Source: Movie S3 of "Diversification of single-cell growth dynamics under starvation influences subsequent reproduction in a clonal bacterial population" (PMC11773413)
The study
The authors use time-lapse microscopy to follow single Escherichia coli cells in membrane-covered microchambers at 30°C while the medium is switched between M63 minimal medium with 0.02% glucose and the same medium without glucose.

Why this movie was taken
It shows two representative microcolonies of a fadE deletion mutant, which lacks an acyl-CoA dehydrogenase of fatty acid β-oxidation. The wild-type counterpart is in another movie. All cells carry sfGFP under a constitutive promoter, shown in grey, used to detect cell outlines; it is not a reporter of metabolism. Single field, fluorescence only. Schedule: glucose until about 6 h, no glucose from 6 to 78 h, glucose again from 78 h. The printed clock (hours:minutes:seconds) runs from 00:00:00 to 87:40:00, with the medium printed beside it. Images were acquired every 10 min in the first 24 h and last 10 h, and every 20 min otherwise; the movie has fewer frames than this implies, so frame spacing may differ; use the clock. Scale bar 5 µm.

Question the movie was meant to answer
How do cells lacking FadE grow and divide, if at all, in each of the three periods?

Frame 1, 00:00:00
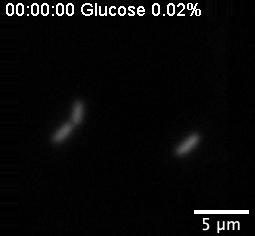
These founder *E. coli* cells live on glucose, which supplies both carbon and energy: glycolysis and respiration yield ATP and precursors, the rod lengthens along its side wall, and FtsZ-guided septation splits it at mid-cell. Once glucose is removed, a cell can draw only on internal stores, on its own recycled lipids, proteins and RNA, or on whatever its neighbours release. Fatty acids freed from membrane lipids are one such source. FadE catalyses the first dehydrogenation of each β-oxidation round, so without it acyl-CoAs should not be broken down to acetyl-CoA. Glucose use does not need this step, so the mutant should grow normally now; starvation is where a defect might appear, as weaker residual growth or division, or as poorer recovery when glucose returns.

At time zero, with glucose present, each microcolony is only just founded. One consists of two short rods, each roughly 2–2.5 µm long, touching end to end at an angle with a dim gap between them; they are probably sisters that have just divided or are finishing septation. The other is a single rod only slightly longer, about 2.2–2.6 µm, with no visible constriction, so it is probably also early in its cell cycle. The sfGFP fills all three cells evenly, so their envelopes appear intact, but one frame cannot show growth rate.

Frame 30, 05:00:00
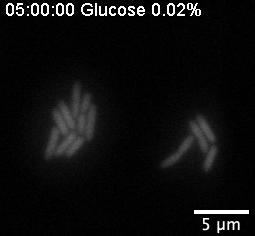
The *fadE* mutant is growing exponentially on glucose, as expected if β-oxidation is dispensable while glycolysis supplies acetyl-CoA and ATP. Elongation and septation alternate. All three founders lengthen first and have divided by 1:40; a second round is complete by about 3:10 in the microcolony founded by one cell and by 4:00 in the other. This takes them from one cell to four and from two to about eight, with perhaps one more division by 5:00, although tight packing blurs that count. Two rounds in roughly 3–4 h suggest a generation time of about 1.5–2 h, plausible for minimal glucose medium at 30°C.

Over the last hour the cells mostly elongate, and one gently curved rod reaches about 4 µm, so it is probably nearing division. Growing daughters push past their sisters and come to lie side by side. Without the wild type here, a small growth difference cannot be excluded.

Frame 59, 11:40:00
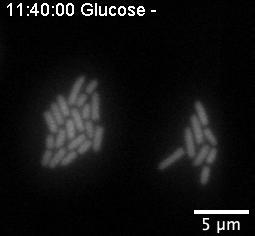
Losing glucose stops elongation within about half an hour, but septation runs on longer, so these *fadE* cells finish divisions without adding new length. Before the switch, a third round was already under way: the smaller microcolony goes from four cells at 5:00 to eight by about 6:40, then stays at eight. The larger one expands until about 6:20 and then keeps its area to within a few per cent until 11:40. Even so, an inner rod splits by about 7:00, one at its tip by 7:30 and another at its opposite edge between 8:20 and 10:00, leaving roughly 19 cells, some only about 1–1.5 µm long.

Such reductive division is common in starving *E. coli*. Chromosomes already replicated and division proteins already made probably suffice for septation, while (p)ppGpp and falling carbon flux curb biosynthesis. These early divisions evidently do not require FadE. Total sfGFP signal rises by about a fifth while cell area stays flat, so cytoplasmic shrinkage alone cannot explain the brightening; continued synthesis or maturation of sfGFP without dilution by growth is more likely. No cell visibly loses its sfGFP, so lysis is not evident.

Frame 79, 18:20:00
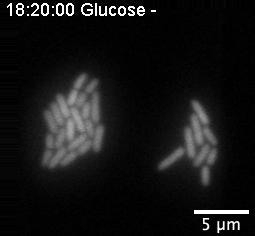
After a standstill of several hours, these *fadE* cells begin to elongate again, very slowly, and their division machinery is still usable. In both microcolonies the typical rod gains about 5% in length by 18:20, mostly after about 14:00, and almost none shortens; at the exponential rate this would have taken under ten minutes. The long rod at the tip of the larger microcolony lengthens from about 2.7 to 3.1 µm, shows no clear constriction through 16:00, has a faint waist at 17:20, and by 18:20 is two daughters of about 1.5 µm, raising the count to roughly 20. The smaller microcolony stays at eight.

A septum appearing some 12 h after glucose loss is probably more than completion of one already closing. It needs energy and wall precursors without FadE-dependent β-oxidation, perhaps from recycled protein, RNA or peptidoglycan, or from neighbours' leakage. Total sfGFP signal rises by roughly a third, far more than cell area, which suggests that protein synthesis also continues. The signal becomes more uneven between cells, perhaps through differing residual synthesis, but no cell visibly empties.

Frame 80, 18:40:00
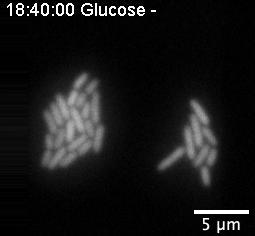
The starved *fadE* cells stay in near-arrest, with no new division or measurable elongation in these 20 minutes. The larger microcolony still holds about 20 cells and the smaller one eight. The two daughters at the tip of the larger microcolony remain end to end at about 1.5 µm each, with the dim gap between them intact, which supports the reading that their septation was real.

On glucose, 20 minutes would have been roughly a fifth of a generation, enough for visible lengthening, so biosynthesis is now far slower. That does not mean it is zero: this interval is too short to reveal growth as slow as the tip rod's earlier lengthening, and it cannot show whether losing FadE contributes. Every cell keeps its sfGFP, so envelopes appear intact; the slight brightness and texture differences are within image variation and do not indicate new synthesis.

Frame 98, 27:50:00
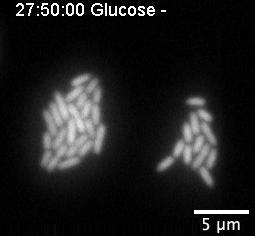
Without glucose, these *fadE* cells keep elongating slowly and initiating septation. In the smaller microcolony, four rods of about 3 µm each split, taking it from eight cells to twelve: the two inner rods by about 22:40, the outermost two between then and 25:50. Individual cells shorten because they divide, yet summed cell area rises by about a fifth, and one outer rod's daughters together exceed its earlier length. This is therefore not purely reductive division. The larger microcolony gains about 12% in area and reaches roughly 23 cells, including a split of the long rod at its edge, though packing blurs that count.

FadE-dependent β-oxidation is evidently not essential for this residual growth. Recycled protein, RNA and wall material, or trace nutrients leaked by other cells, probably supply it; without wild type, a partial defect remains possible. Total sfGFP signal rises by about half, well beyond the gain in area, so these cells very probably still make protein and accumulate it because growth dilutes it so slowly. No cell visibly lyses.

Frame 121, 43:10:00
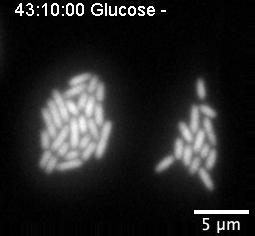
Division has nearly ceased in these starved *fadE* cells, while a subset still elongates slowly. The smaller microcolony gains only one cell in 15 h, going from twelve to thirteen, against four divisions in the preceding 9 h. That split, of an inner rod about 2.4 µm long, and the split of a long central rod in the larger microcolony (now roughly 24 cells) are both complete by about 33:10; I see no clear division after that.

Lengthening is uneven. The rod at the larger microcolony's edge grows from about 2.7 to 3.4 µm without visibly constricting, and two inner rods of the smaller one gain about 0.5 µm each, while the outermost daughter hardly changes. Length alone therefore no longer brings prompt septation. Dwindling recycled material probably limits replication or divisome assembly, though neither is visible here. All cells retain sfGFP, arguing against lysis. The detached cell swings without growing much, so its movement is probably passive.

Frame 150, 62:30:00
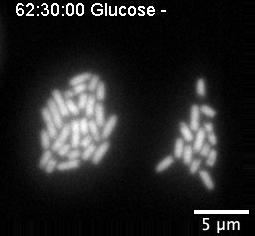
These starved *fadE* cells can still divide, so the block at the larger microcolony's edge was a delay. Its rod, 3.4 µm at 43:10, reaches about 3.7 µm and splits at about 47:10–48:30, over 40 h after glucose loss. Its two daughters then keep lengthening, from about 1.7 to 2.1 µm each, so some biosynthesis persists. I see no other certain division, and the smaller microcolony stays at thirteen.

Most other cells stop lengthening, and several shorten by roughly 10%, including the detached cell and the rod along the larger microcolony's base. Gaps open between neighbours from about 59:10. Because sfGFP marks cytoplasm, this probably reflects cytoplasmic shrinkage as cells consume internal material; slight focus changes could contribute.

In the same hours, sfGFP thins near the middle of one outer rod of the smaller microcolony, and a small round body becomes distinct from one end of a rod near the larger one's tip. The first could be a late septum and the second a minicell, but both appear just as shrinkage sets in, so cytoplasm parted by local shrinkage is at least as likely. No cell visibly empties, though retained sfGFP cannot prove viability.

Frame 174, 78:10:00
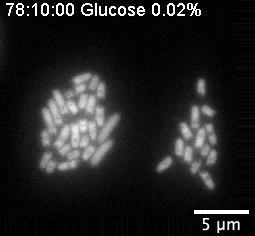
Late starvation splits these *fadE* cells into two behaviours: most shrink slowly, while two neighbouring rods at the larger microcolony's edge, the daughters of the delayed division, keep growing. Each lengthens by about a third, to roughly 3 µm, essentially all before glucose returns, and neither visibly constricts. Their sfGFP concentration falls by a little under a tenth, yet the total per cell rises by about 10–20%, so they probably still make the protein, only slightly more slowly than growth dilutes it. Isolated cells of the smaller microcolony instead lose about a fifth to a quarter of their total sfGFP signal, perhaps through proteolysis, slow leakage or bleaching without replacement. The growing pair may be scavenging material released by neighbours; a shared inherited state or a mutation is also possible.

Elsewhere cells shorten by about 5–10%, gaps widen and sfGFP becomes patchy, with dark spots inside many cells. This supports cytoplasmic shrinkage; the spots might be compacted nucleoids, aggregates or plasmolysis spaces that exclude sfGFP. No cell empties, and I see no certain division.

Glucose has been back only about 10 minutes, too briefly to judge recovery.

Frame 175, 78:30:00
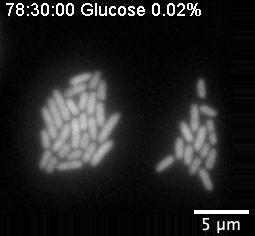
These starved *fadE* cells respond to glucose within half an hour by re-expanding their cytoplasm. Most rods lengthen by about 12–20% in 20 minutes; the one along the larger microcolony's base gains over a quarter. The typical cell thereby returns to the length it had at about 43 h, before shrinkage, and total sfGFP changes by less than 3% in each microcolony while its concentration falls. This points to water refilling an existing envelope rather than new growth. Glucose uptake likely restores energy for taking up potassium and other solutes, and water follows. Accordingly, gaps close, most dark spots fade, and sfGFP becomes dimmer and more even. The two edge rods that kept growing through starvation barely change, presumably because their cytoplasm had not shrunk; since they lie in the same field, a focus shift is unlikely to be the main cause.

The round body near the tip is continuous with its rod again, so it was probably cytoplasm parted by local shrinkage. The thin middle of the outer rod in the smaller microcolony partly refills, leaving at most a shallow waist, so that microcolony still has thirteen cells. No new division is visible. This early response evidently does not require FadE, but sustained growth remains to be shown.

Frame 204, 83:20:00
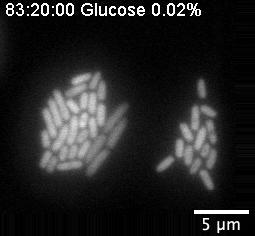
Glucose restarts proliferation only in the two edge rods that had kept growing through starvation. Both barely lengthen for the first hour, then go from about 3 µm to 4–5 µm. One splits by 82:30 and the other by about 83:00, giving four cells whose summed length is roughly double. Once under way, doubling takes about 3–3.5 h, slower than before starvation. Each daughter is dimmer, consistent with growth diluting accumulated sfGFP, and their expansion pushes and rotates neighbours at the base.

The other *fadE* cells, including all thirteen in the smaller microcolony, neither elongate measurably nor divide. Their swelling may therefore show only restored osmotic balance, separate from restored biosynthesis. They could be in a long lag, dormant or irreversibly damaged; retained sfGFP cannot distinguish these. The growing pair probably kept active ribosomes and metabolism, or carry a mutation. In other *E. coli* cultures, too, cells that shut down last tend to resume growth first [PMC4822139]. Regrowth evidently does not require FadE, but without wild type its contribution to the others' failure is unknown.

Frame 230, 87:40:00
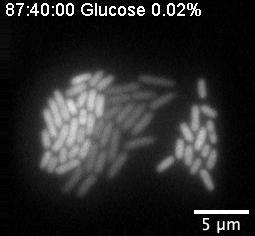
The regrowing *fadE* lineage is now back in exponential growth: its four cells become roughly 17 or 18 in 4 h 20 min, a doubling time of about 2 h. That approaches the 1.5–2 h seen before starvation, so the slower rate in my last note was probably a transitional phase while ribosomes and biosynthetic enzymes were rebuilt. Rods still average about 3 µm, so elongation and septation are again coupled. Their sfGFP keeps dimming, as expected if growth dilutes protein accumulated during starvation.

No bright neighbour, nor any of the thirteen cells in the smaller microcolony, measurably elongates or divides nearly 10 h after refeeding. Their tilting and displacement beside the lineage are passive pushing. Since fed cells of the same genotype lie against them, lack of glucose is an unlikely cause; dormancy, damage or death is more plausible, and sfGFP cannot separate these. FadE is therefore dispensable for growth on glucose, residual starvation divisions and regrowth, but whether its loss reduces how many cells recover requires the wild type and more colonies.

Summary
On glucose, these *fadE* cells couple elongation to septation, doubling in about 1.9 h; three founders become about 13 cells by 5:00. After glucose removal at about 6 h, elongation stops within about half an hour, while septation continues, producing some shorter cells. From about 14 h slow elongation resumes and occasional divisions follow, probably fed by recycled macromolecules or material leaked by neighbours. The smaller microcolony goes from eight cells at 18:20 to thirteen by 33:10, and the larger reaches about 24; total cell area peaks about 1.4-fold above its value at glucose loss. A delayed split at the larger one's edge follows at about 47–48 h. Later, most cells shrink, their sfGFP becomes patchy and isolated ones slowly lose part of it, but that split's two daughters keep lengthening and still accumulate sfGFP. Within 30 min of refeeding at 78 h, the shrunken cells regain their earlier length, probably by osmotic water uptake, yet do not then grow. Only the two edge rods resume proliferation, each dividing by about 83:00 and together yielding about 17–18 cells by 87:40. No cell visibly empties.

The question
With glucose, *fadE* cells grow and divide exponentially (0:00–5:00). Without it, they pause, then divide ever more rarely, with slow, uneven elongation (18:20, 27:50 and 43:10); after about 48 h I see no certain division, although two rods still lengthen. After refeeding, only those two of about 38 cells regrow, reaching a doubling time near 2 h (83:20–87:40), while the rest stay arrested for nearly 10 h. In the paper's wild-type movie, one microcolony expands about 1.9-fold during the same starvation, from about 37 to 81 cells, swells only 1–3% on refeeding, and roughly half its cells regrow. Losing FadE therefore appears to weaken late starvation growth and recovery rather than growth on glucose, but packing blurs counts and so few colonies, possibly differing in density, cannot give frequencies or prove the cause.

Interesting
1. Regrowth came only from cells still growing late in starvation. Maintained metabolism, heritable state or a mutation could explain this; elsewhere, *E. coli* cells that shut down last also resume first [PMC4822139]. Edge position alone is insufficient, since other exposed cells failed. The association is clear here, but it is one lineage. Test: track many colonies, then sequence and re-starve regrown cells.

2. Most *fadE* cells shrank, re-expanded within 30 min of glucose and then stayed arrested, so osmotic recovery may be separable from biosynthetic recovery. The swelling is firm, since the two growing rods in the same field did not change; its mechanism is a guess. Test: combine membrane-potential and permeability dyes with a protein-synthesis reporter, refeed with a non-metabolizable glucose analogue, and follow regrowth for longer.

3. Total sfGFP signal rose about threefold from 6:40 to 43 h, far more than cell area, then its concentration fell in the growing lineage. Continued synthesis with little dilution, followed by growth dilution, fits; early shrinkage does not. I am fairly confident. Test: measure total sfGFP per cell with an independent volume marker, with and without a translation inhibitor.

